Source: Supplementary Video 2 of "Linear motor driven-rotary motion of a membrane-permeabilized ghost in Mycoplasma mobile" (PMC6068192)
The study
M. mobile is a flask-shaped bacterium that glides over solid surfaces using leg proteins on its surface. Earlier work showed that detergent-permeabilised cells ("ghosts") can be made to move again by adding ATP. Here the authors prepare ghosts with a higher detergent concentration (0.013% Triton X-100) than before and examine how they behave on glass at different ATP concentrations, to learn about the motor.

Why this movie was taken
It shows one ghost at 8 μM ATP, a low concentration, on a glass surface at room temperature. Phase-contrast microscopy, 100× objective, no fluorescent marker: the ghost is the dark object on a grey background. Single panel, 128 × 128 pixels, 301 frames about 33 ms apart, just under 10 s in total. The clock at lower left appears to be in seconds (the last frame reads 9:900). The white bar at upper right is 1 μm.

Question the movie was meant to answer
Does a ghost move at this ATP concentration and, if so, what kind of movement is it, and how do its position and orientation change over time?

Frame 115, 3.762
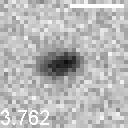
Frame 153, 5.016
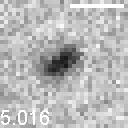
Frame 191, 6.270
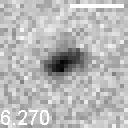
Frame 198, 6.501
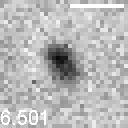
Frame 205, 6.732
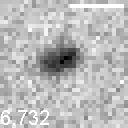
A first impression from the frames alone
The standstills look too quiet for a freely swivelling body, as if the ghost were briefly clamped. Seen: the axis changes by less than 20 degrees over 3.37-3.63 s and by roughly 10 degrees over 6.17-6.37 and 7.03-7.19 s. Inference from standard drag: treating the body as a sphere of about 0.3 um radius in bulk water gives rotational diffusion near 6 rad2/s, or roughly 90 degrees rms in 0.2 s. Even with several-fold more drag near the glass, tens of degrees are expected. Several quiet spells therefore favour an extra attachment that fixes the angle, such as a second leg staying bound, over the tether drag or thermal jitter offered in the notes. This would be the state expected if a leg waits for ATP, but ATP waiting itself is not shown.

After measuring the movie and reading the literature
Rotating bacterial ghost holds still, once clearly
In ten seconds of turning, one permeabilised bacterium held its angle for about a quarter of a second (one of three spells checked) more steadily than drift plus thermal jitter usually allows, which resembles pauses that the source paper already reports.

Two tests that the clamp claim needs, dwell noise against ATP concentration and against a non-hydrolysable analogue, cannot be run on these files. The cause therefore stays untested, and the count is one firm spell in one ghost.

The first reader saw this M. mobile ghost, turning at 8 uM ATP, pause too quietly for a free swivel. I fitted its axis in every frame with about 2.7 deg error. It turns 12 times in 10 s, moving -14 +/- 15 deg per frame.

One of three spells holds. Frames 103-111 have a step scatter of 3.4 deg, no more than noise. Frames 188-194 are quiet only after a 17 deg step; 214-219 are not quiet (9.7 deg).

Is one spell more than chance? Constant drift plus diffusion reproduces the number of 20-25 deg stalls, so stalls as the eye picks them are ordinary. The stillest windows are rarer: P = 0.00-0.036 after correcting for window width and statistic, but 0.03-0.05 with a second angle estimator. That is moderate evidence. A stiff 34-deg stepper predicts twice as many tight spells as seen, so neither simple model fits everything.

The reader's diffusion value is about four times too high. The paper's drag implies 1.7 rad2/s and the movie about 1.5, still nearly 50 deg rms in 0.23 s. The qualitative argument survives.

Other movies show quiet holds under other conditions. In Movie 1 four of four ghosts beat the diffusion null, though that null is too strict for long stops; two show a flat MSD, the other two creep. A Movie 3 ghost held after sialyllactose had shifted off its orbit, which suggests resettling. Movie 1 is at saturating ATP, so a hold need not mean waiting for ATP, and nonspecific sticking looks the same.

The source paper already has the biology. Fig 2b plots pauses in an 8 uM propeller; Figs S3, S5, 3d and 4a show flat dwells; the text assigns low-ATP dwells to ATP binding and sialyllactose dwells to leg binding time. PMC4937208 adds that ghosts stay bound when ATP runs out. The only addition is to compare dwell noise with free diffusion, and one 0.25 s spell cannot carry it.

Conclusion: one probably genuine brief hold, holder unknown, phenomenon in the paper.

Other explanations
1. Drift plus thermal diffusion, spells picked by eye. Explains variance, exposure autocorrelation and the number of 20-25 deg stalls. For 104-111 the corrected P is 0.00-0.05. About 30%.
2. Nonspecific sticking to glass. Identical in these pixels; stuck neighbours exist (step SD 1.5-2.5 deg). Not excluded by any test here. About 35% as the identity of any hold.
3. Fixed surface trap. Angular preference mod 360 P = 0.5; mod 180 P = 0.02 uncorrected, possibly fit bias. About 10%.
4. Higher constant drag without a hold. The reader's 6 rad2/s is about four times too high; D about 1.5 still gives about 47 deg rms in 0.23 s. About 5%.
5. Repeated frames or measurement artefact. Repeats excluded; the result weakens with the noisier moments estimator but the spell remains. About 3%.

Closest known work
Nearest: PMC6068192 (source, opened). Same: pauses in rotating ghosts including an 8 uM propeller, ATP-binding dwell, bound-leg dwell under sialyllactose. Left as new: only the diffusion argument, resting here on one spell.
PMC4937208 (opened, passages): starved M. mobile stays bound through its feet; cells stayed bound when ATP was depleted in ghost experiments, and new ATP may be needed to release a foot. Same idea; whole cells pulled with tweezers, not rotation.
PMC8498583 (abstract only, not opened): stepwise movement in M. pneumoniae, another species.
The 2014 70-nm-step paper was searched for and not found in the open set.

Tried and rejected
Duplicate frames. Preferred angles and pairwise-distance peaks: none convincing. Poisson 22 or 45 deg stepping and 34 deg stepping with stiff dwells: too many quiet spells. Looser-dwell versions (jitter 10-15 deg) match the tight-spell count but give too much step variance, so no stepping model fitted everything; nor does plain diffusion (central step spread too narrow, P < 0.01). Link between local speed and jitter: r = -0.04. Raw excess kurtosis of 3.4 partly comes from a possible fit glitch at frames 84-85 and is not used.

